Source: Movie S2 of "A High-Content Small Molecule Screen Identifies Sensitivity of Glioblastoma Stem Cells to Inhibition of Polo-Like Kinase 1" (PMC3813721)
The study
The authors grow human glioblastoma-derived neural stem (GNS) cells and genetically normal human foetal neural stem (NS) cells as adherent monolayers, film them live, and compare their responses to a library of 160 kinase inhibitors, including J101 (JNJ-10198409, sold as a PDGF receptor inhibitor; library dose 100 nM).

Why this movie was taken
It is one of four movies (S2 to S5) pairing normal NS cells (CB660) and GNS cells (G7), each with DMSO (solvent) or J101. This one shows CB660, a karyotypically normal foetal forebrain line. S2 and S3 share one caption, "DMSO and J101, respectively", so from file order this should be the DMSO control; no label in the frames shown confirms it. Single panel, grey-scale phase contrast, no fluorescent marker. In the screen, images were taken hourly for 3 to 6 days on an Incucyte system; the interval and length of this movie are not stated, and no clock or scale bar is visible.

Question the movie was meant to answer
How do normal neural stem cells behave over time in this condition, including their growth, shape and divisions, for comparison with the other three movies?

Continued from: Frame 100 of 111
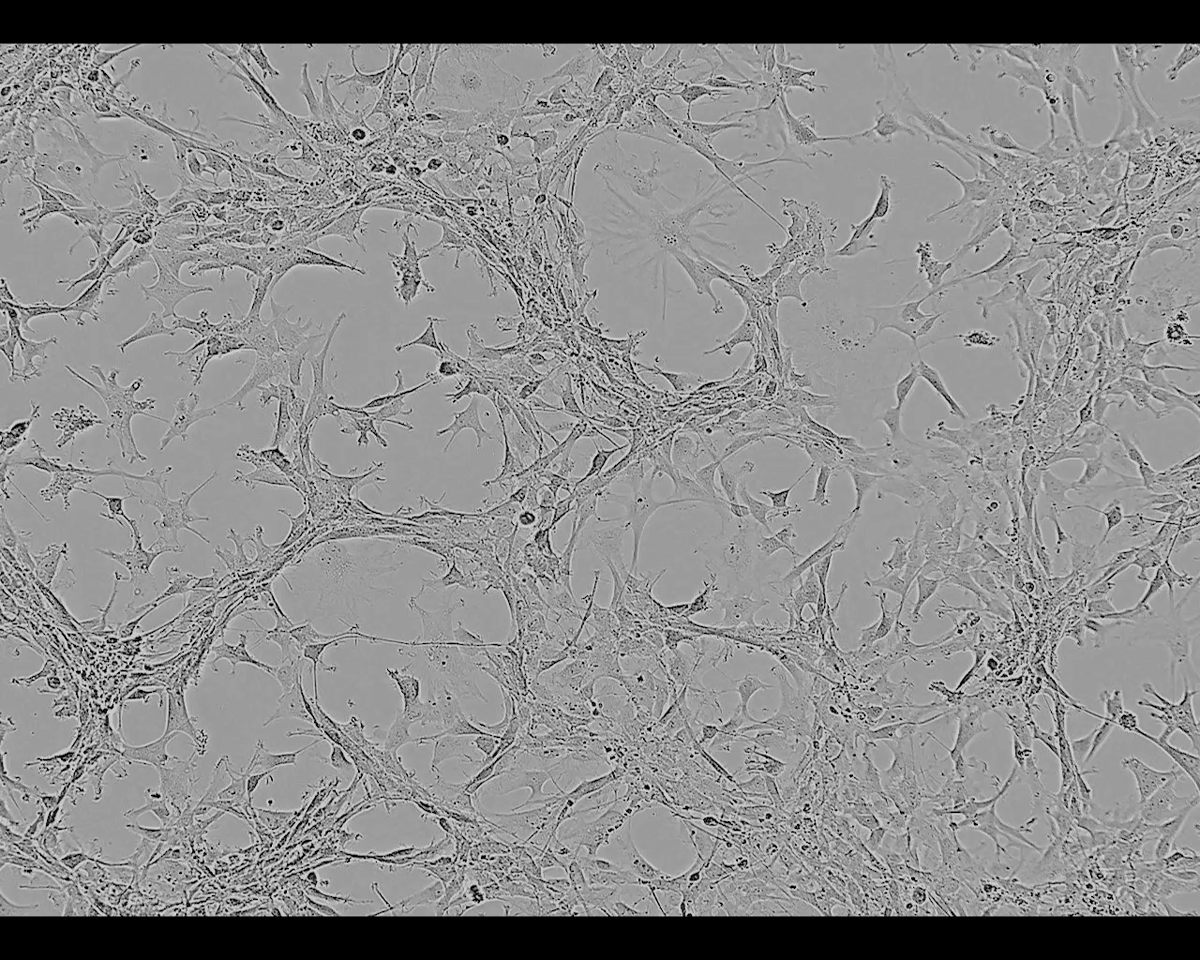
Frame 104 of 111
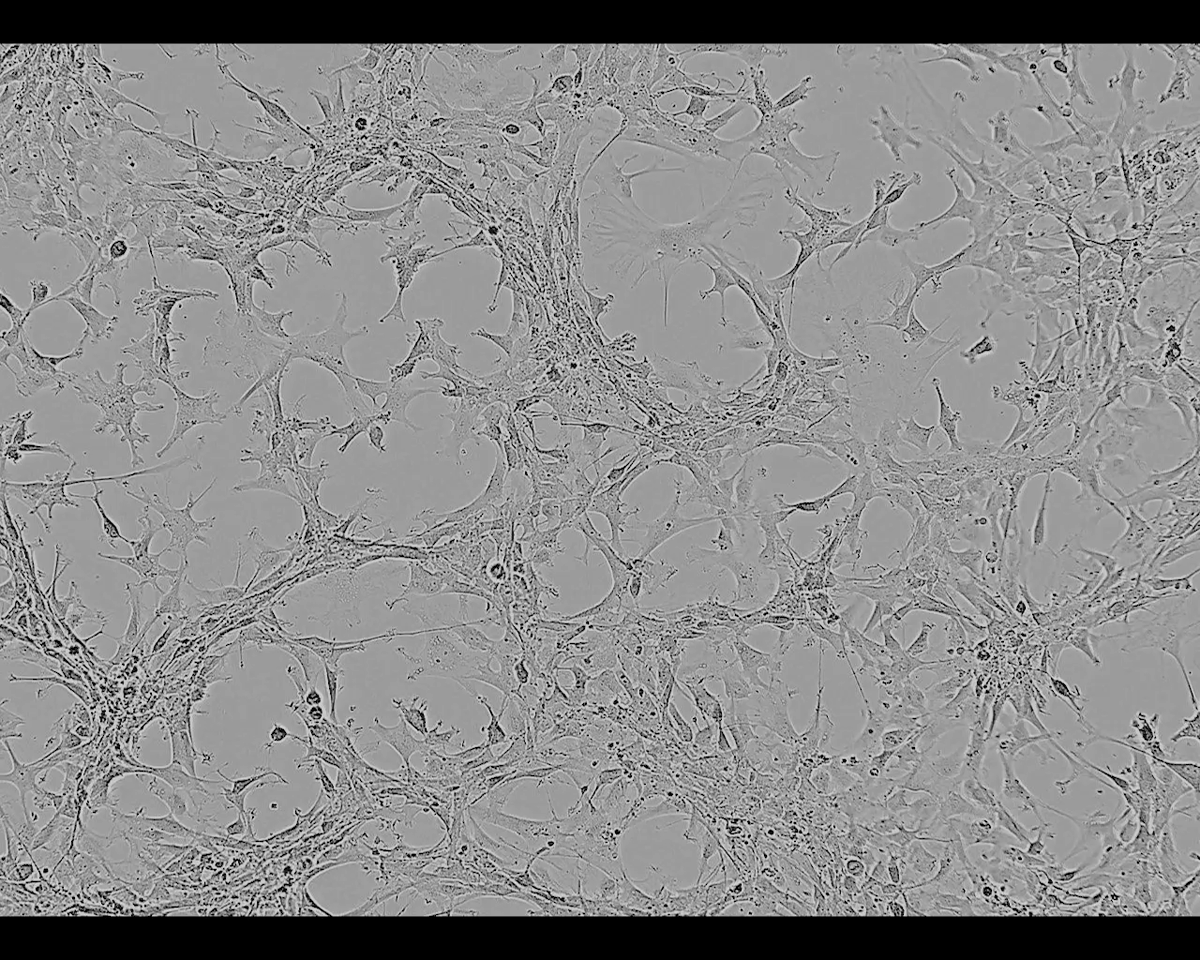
The neural stem cells are dividing inside a loaded cord while the right side of the network reroutes. Near the top of the diagonal cord below the left hub, spread cells at frame 102 give way to a matched pair at frame 104, probably sisters. Another round cell beside them keeps a thin process on the cord. The hub's arms stay aligned, so local rounding need not break the network.

On the right, the vertical strand loosens and cells form a thin crosswise arc toward the central cord, probably as adhesion and tension shift. The upper-centre flat cell stays anchored but broadens its fan.

Of the two joined spindles near the right-hand flat cell, one apparently rounds at frame 102 and is spread again by frame 104, another reversible rounding without a visible pair. The left-edge granular cluster is gone by frame 102 without obvious debris, and the star-shaped cell beside it is now broader and grainier, so respreading, merging from view or engulfment all remain possible. The dark sphere in the upper-left strand still persists, favouring arrest or death over ordinary mitosis.

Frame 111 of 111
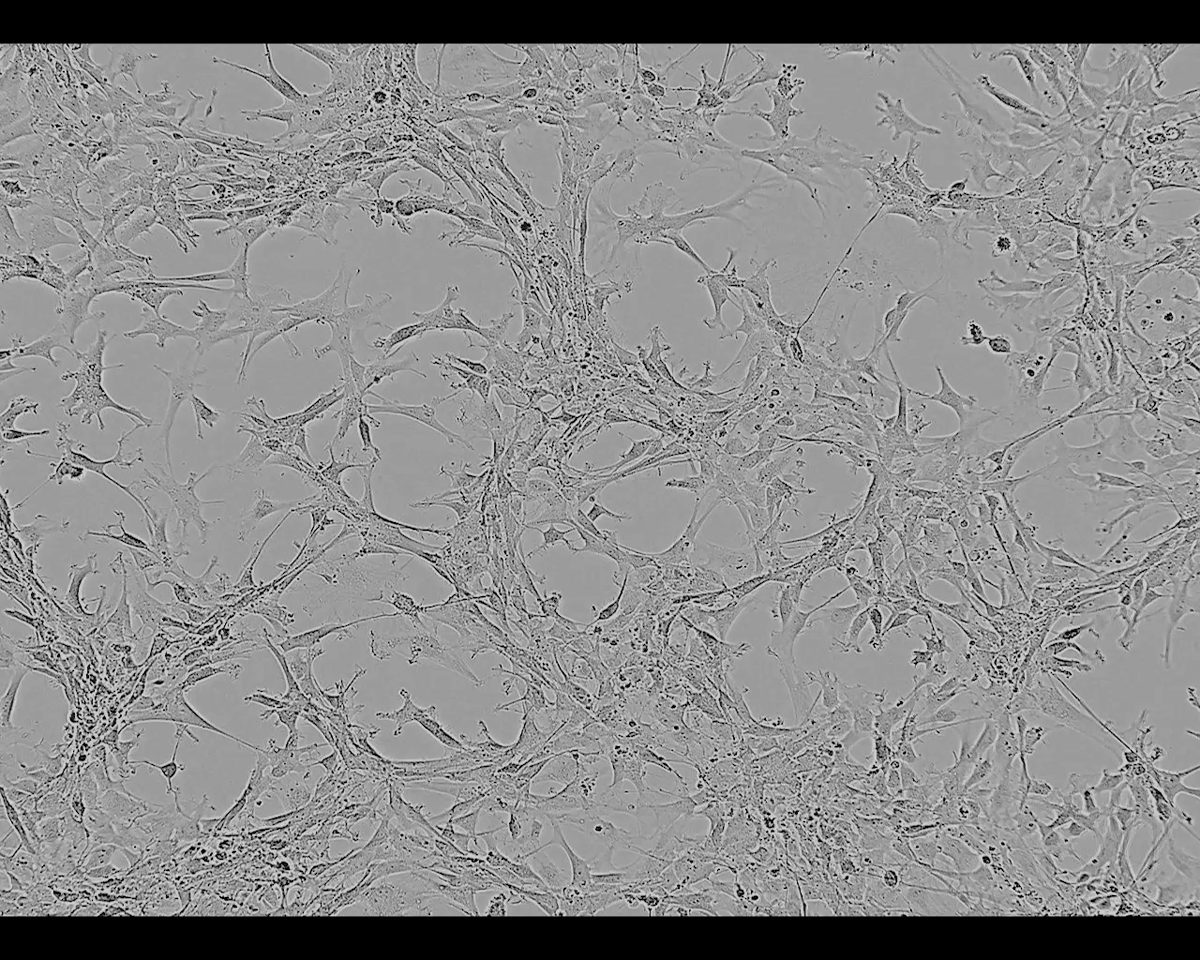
The neural stem cells end the movie still dividing and rerouting their network. Right of centre, a sphere in the clearing at frame 106 becomes a two-lobed pair in the same place by frame 109 and is gone by frame 111, where a stretched, spread cell lies, fitting mitosis and respreading. The diagonal-cord pair is gone by frame 106, where aligned spindles remain, while a new pair above the left hub at frame 109 turns ruffled by frame 111, probably as the daughters reattach. A cluster of dark, rounded bodies at the foot of the hub at frame 106 has also dispersed by frame 109; I cannot tell whether its cells divided or merely rounded.

The hub's taut cord frays into thin strands as cells from above form a continuous cord toward the centre, probably taking over some of the tension. The upper-centre flat cell draws its broad fan into an elongated form, so it is anchored but still remodelling. The dark sphere in the upper-left strand persists, leaving arrest or death likely.

Overall, this movie shows motile cells with repeated, unsynchronised divisions and only scattered possible deaths. Rounded cells rise from about 5 per image over frames 1 to 21 to between 17 and 20 on average afterwards, but do not build up, so most finish or reverse their rounding. Total cell number was not counted, so net growth stays open.

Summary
The neural stem cells behave as a motile, contractile, dividing population. The file holds 52 separate images, each shown for two or three frames. Attached but unevenly spread at frame 1, the cells condense into cords and hubs by frames 42 to 55. Large clearings (wider than about one-fortieth of the field) grow from about 4% of the field at the start to 12% at frames 76 to 79, then partly refill to 6 to 9%. Links are exchanged throughout: a hanging bridge loses its lower end by frame 55 and is withdrawn by frame 70, a new focus forms by frame 85, and a failed hub link returns by frame 91. Probably, integrin adhesion, actomyosin pulling and cell-cell contact set where cords form or fail, while migration supplies cells; none of these molecules is visible here.

Division runs alongside, unsynchronised. One cell is round at frame 29, a pair at frame 31 and spread by frame 34, three images in a row. Rounded cells rise from about 5 per image early to 17 to 20 later, and after frame 23 only about one in ten is still round in the next image. Some respread without dividing, as at frames 59 to 64, so shape alone does not give fate. In other cells, partial loss of substrate grip is enough to trigger rounding outside mitosis (PMC10165398). Probable deaths are scattered, the clearest being the granular cluster at the upper right edge from frame 81.

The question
This movie answers the question largely. It clearly shows the shape and movement of normal cells: spindle-shaped and branched forms migrate, align and rebuild cords throughout. Repeated divisions are best seen at frames 29 to 34, 74 to 81 and 106 to 111, without widespread death. The paired movie S3 of the same line supports reading this one as the solvent control: by the same measure it reaches about 58 rounded cells per image at frames 44 to 64, against 20 here, and about a quarter are still round in the next image. That fits J101 hindering mitosis; the same compound causes G2/M arrest in glioblastoma lines (PMC6162497). S3 also condenses into a network, and its large clearings stay near 15%, so network formation does not separate the two conditions, while refilling of the clearings is seen mainly here. Growth is not settled, because total cells were not counted: refilling could reflect new cells or respreading. A rate per hour needs the interval; at the screen's hourly imaging, 52 images would span about two days.

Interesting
1. The monolayer turns into a shifting network. This could mean that cell-cell pulling rivals grip on the substrate, or that the laminin coating weakens. I am confident of the pattern, not the cause. Test: vary laminin dose, inhibit myosin II or block N-cadherin, and measure clearing area.

2. Two broad, flat cells hold their places while neighbours move, and the upper-centre one remodels its radial processes (frames 55, 79, 91 and 111). They could be astrocyte-like, senescent or polyploid. Their low motility is fairly certain; their identity is a guess. Test: after filming, stain the same cells for GFAP, Nestin, senescence-associated β-galactosidase, EdU and DNA content.

3. Cells appear to divide within cords that persist (frames 74 to 79 and 102 to 104). Retained processes or neighbouring cells could carry the tension through mitosis; in HeLa cells, mitotic cells weaken matrix adhesion but strengthen adhesion to neighbours (PMC10104879). I am moderately sure of the divisions, less of the mechanism. Test: image membrane and histone reporters at short intervals, then cut the processes with a laser and measure recoil.

